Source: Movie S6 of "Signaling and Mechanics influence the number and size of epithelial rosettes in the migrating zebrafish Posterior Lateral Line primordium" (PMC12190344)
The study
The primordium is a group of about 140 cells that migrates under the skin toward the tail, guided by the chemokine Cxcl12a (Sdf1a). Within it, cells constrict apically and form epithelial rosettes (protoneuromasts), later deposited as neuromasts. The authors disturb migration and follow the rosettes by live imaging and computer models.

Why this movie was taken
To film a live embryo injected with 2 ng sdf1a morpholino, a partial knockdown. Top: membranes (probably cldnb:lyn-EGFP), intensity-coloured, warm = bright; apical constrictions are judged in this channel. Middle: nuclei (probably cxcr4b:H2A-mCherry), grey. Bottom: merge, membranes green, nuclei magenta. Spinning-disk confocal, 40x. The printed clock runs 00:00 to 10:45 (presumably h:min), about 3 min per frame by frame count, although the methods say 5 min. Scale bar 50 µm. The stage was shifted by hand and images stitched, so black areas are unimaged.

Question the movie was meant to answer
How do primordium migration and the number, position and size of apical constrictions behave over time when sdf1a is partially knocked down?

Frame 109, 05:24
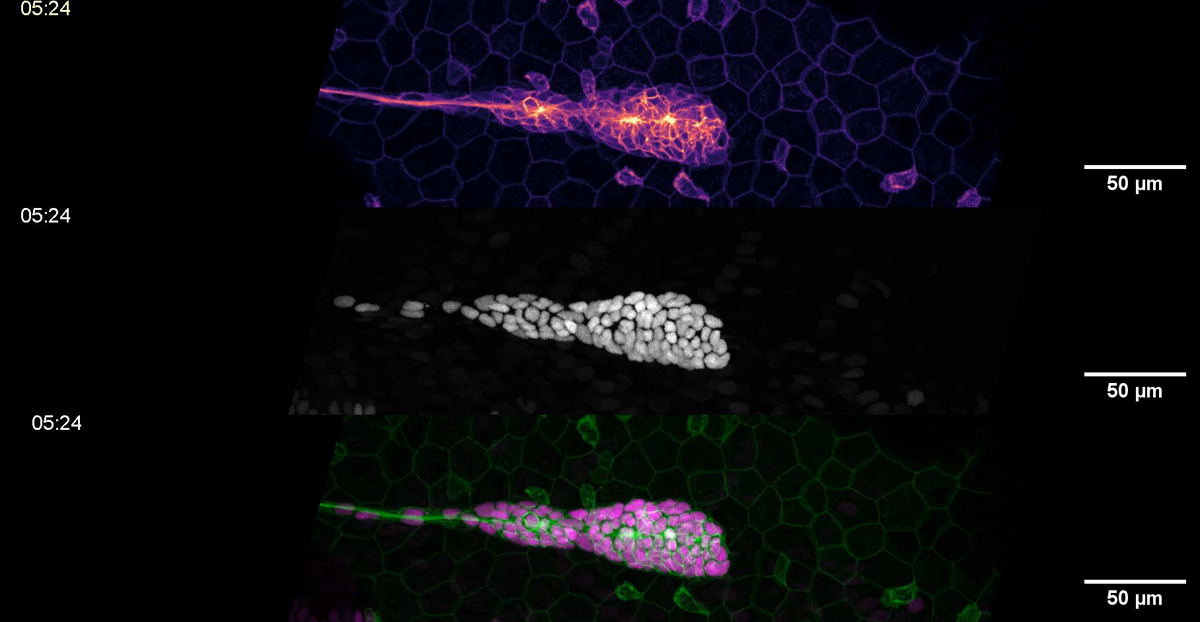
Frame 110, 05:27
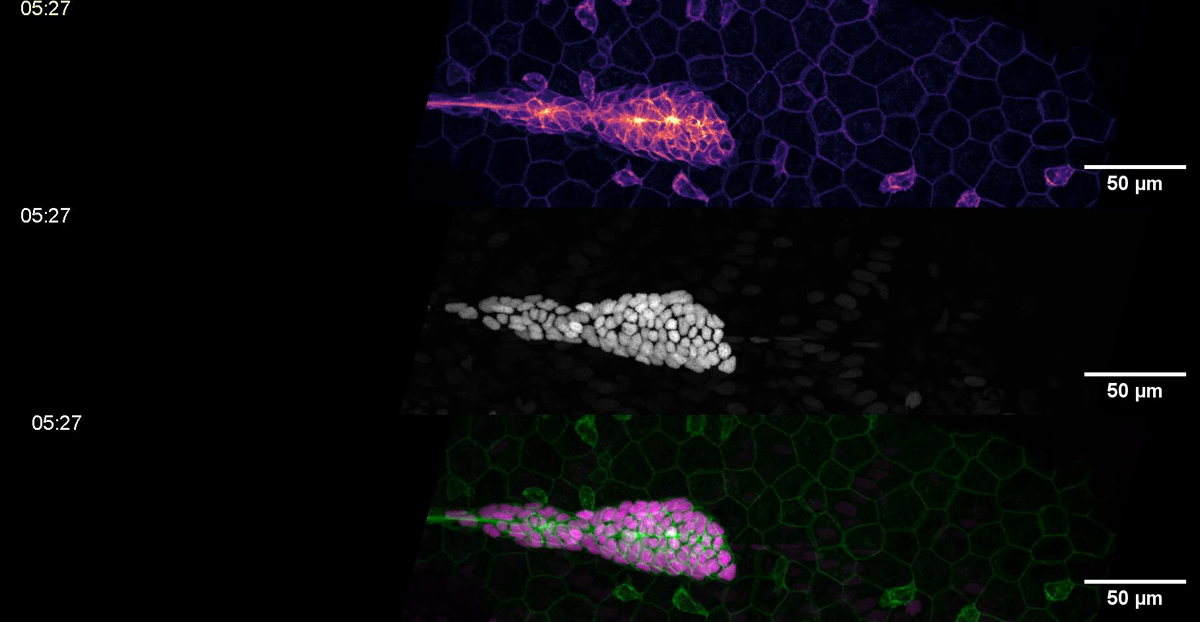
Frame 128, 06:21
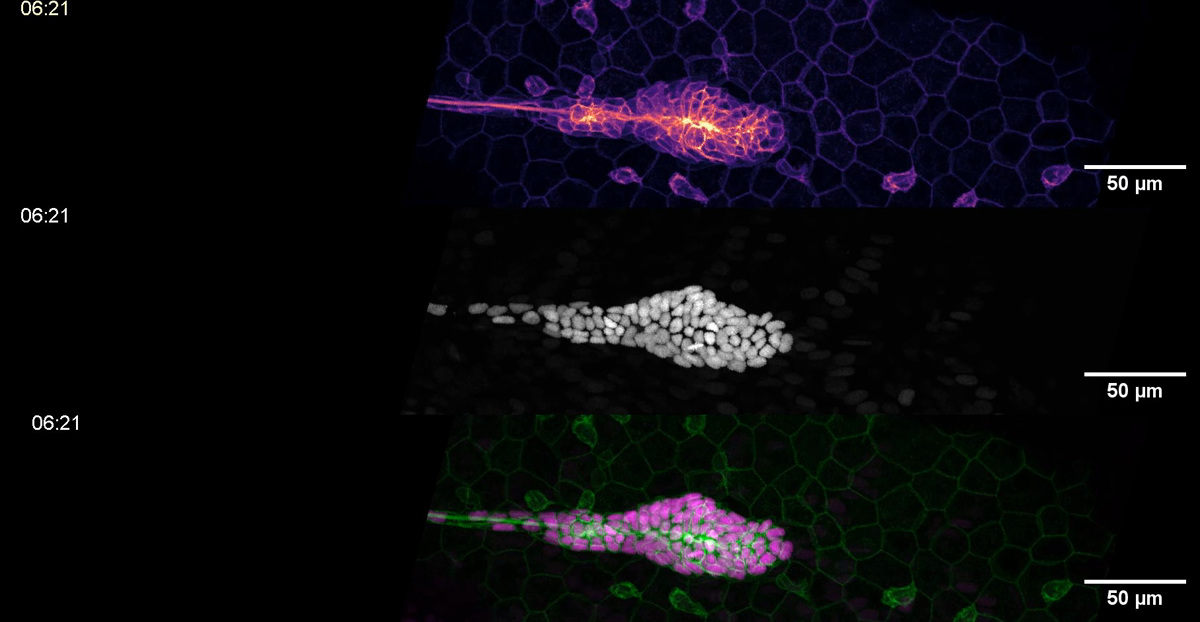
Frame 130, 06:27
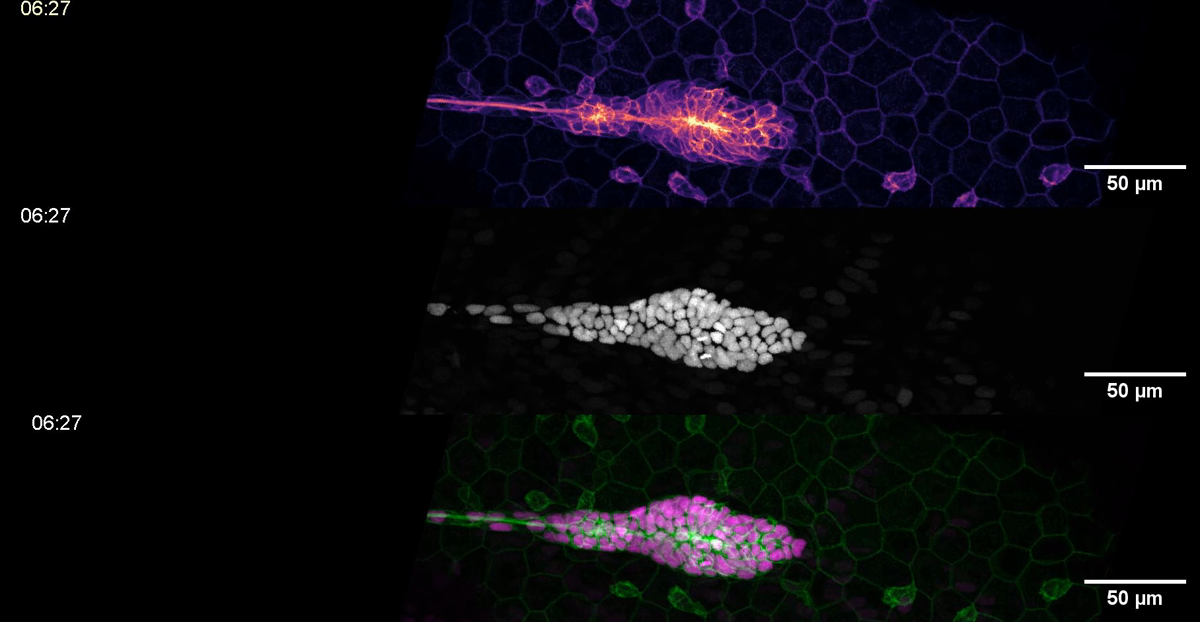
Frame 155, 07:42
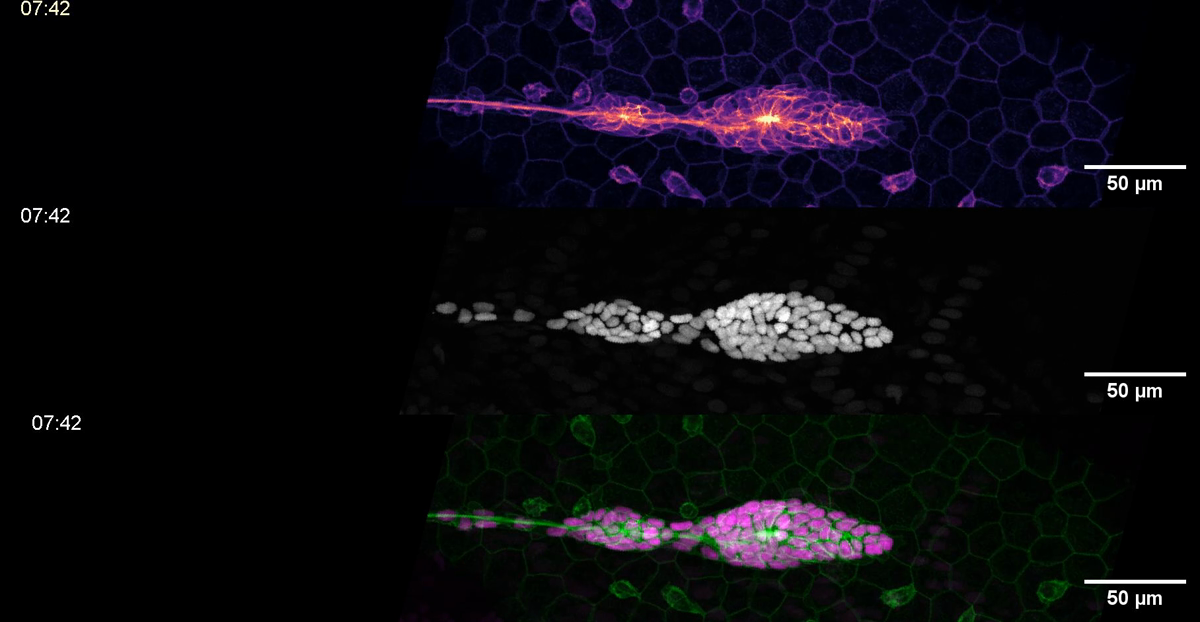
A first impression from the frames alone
Two neighbouring rosette apices are squeezed into one and later come apart again. Seen: the middle and front foci close from ~25 µm to ~17 µm while the front is blunt, to ~10 µm by 06:21, and form one compact star-like apex by about 07:10. The apex lengthens along the migration axis from about 08:30 and shows two bright centres ~12 µm apart by 09:48. Known: rosettes are usually treated as discrete units organised by Fgf and kept apart. Inference: rosette number may depend partly on tissue geometry. Crowding against a slow front could merge apices and elongation could release them. If the two identities survive, the merging is only apparent; if not, one large rosette has divided. Overlap in projection and signal saturation limit the claim.

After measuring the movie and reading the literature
Two fish rosettes merge, then part again
In 1 of 1 films of this kind of embryo, two neighbouring rosette centres in the migrating cell group come together into one bright spot after the front slows and later appear as two again, which the source paper itself plots and explains.

What cannot be settled comes first: no cell was followed through the merge, no junctions were imaged in 3D and no force was measured. True fusion and its cause remain inference.

The lateral line primordium carries rosettes, each marked by a bright point where cells narrow their tips. In 1 of 1 sdf1a-morphant movies two such points come together and later appear as two again. They are 23.8 µm apart at frame 89, 15.5 at 113, 11.8 at 125 and 6.5 at 141, and one peak by 149. Tracking back from the end, two peaks are 7.1 µm apart at 187 and 12-13 µm at 195-211. The dip between them is clear before (0.58-0.69 of the peak), nearly gone at 133-145, and clear again at 197-213 (0.67-0.76) (which replaces an earlier poorer colour inversion). A space-time plot shows two lines joining and forking. The merged centre is saturated, so it may hide two touching apices.

The proposed cause fits in part. The front slows to about 0.4 µm/min at frames 89-113, the group widens to 43 µm, and the apex lengthens later when the front is fast. But front speed does not predict the rate of separation at the same moment (r = -0.13), and it correlates negatively with spacing (r = -0.69). A good match (r = 0.72) appears only at a lag of 60 minutes picked afterwards, from about one cycle. Closure ends during recovery, and the two centres resolve during a second slow-down.

Merging also occurs in 1 of 3 other embryos: heat-shocked S2, where two foci close into one by frames 14-18. Wild-type S1 shows none by eye; control S5 is ambiguous. Re-splitting in the migrating group is clear in 0 of these 3.

The paper reports the whole event. Figure 1B marks this embryo with two arrowheads, then one, then two. Figure S1 is described as 'rosettes fusing and splitting' and plots both tracks. Figure 5D models fusion on stalling and splitting on resumption. The journal version, PMC13405218, counts fusion in 2 of 8 morphants and 10 of 10 heat-shocked primordia and notes occasional events in controls, so in morphants it is the less common outcome.

The observation is real and is what the authors chose the movie to show. What remains is a possible delay in one embryo, untested elsewhere, and an S1B distance axis about 3.5 times larger than the movie gives.

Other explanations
These answer two questions. What the merged state is: (a) two apices that only touch, below the resolution of a saturated projection: for, similar identities are suggested by two centres before and after, and values near 250-255; against, nothing decisive; about 0.4. (b) One rosette lost and another formed anew: for, a new focus does form further forward and the second spacing (12-13 µm) is smaller than the first (20-24 µm); against, both bright lines converge and the fork grows from the bright apex; about 0.1. (c) real merging of apices, about 0.5. What drives it: front slowing and stretch (above), or ordinary rosette maturation independent of stretch: for, the poor zero-lag correlation and the split during a slow-down, and fusion or splitting sometimes seen in controls, which the authors link to speed changes; about 0.2. Stage shift or stitching artefact: against, within-frame, gradual; about 0.02.

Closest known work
PMC12190344 (source, opened): same embryo, same merge and split, same mechanical explanation. PMC13405218 (Development 2026 version, opened): same movie kind, with counts 2/8 morphants and 10/10 heat-shocked for fusion, splitting then re-fusion in 5/16 with PP1 then heat shock, and occasional events in controls. PMC5235355 (eLife 2017, opened with keyword search only): Notch makes larger organs; no transient merging found in the passages. PMC10820872 (abstract only, not opened): Mcf2lb and rosette integrity. Left as new: at most an unproven delay between front speed and apex spacing in one embryo.

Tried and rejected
Stage shift or stitching as cause: rejected, spacing is within-frame and gradual. Saturation as sole cause: rejected for the two-focus phases, not excluded for the merged phase. Inferno colour inversion: replaced by magma, conclusions unchanged. Skin-drift correlation gave implausible jumps, not used. First front measurement cropped the right edge, redone with a wider mask. Automatic largest-spot position switches apices before about frame 129, so its speed there is not used. Instant link of front speed with separation rate: tested, came out against (r = -0.13). Cell identity through the merge: not resolvable in a projection, not attempted.

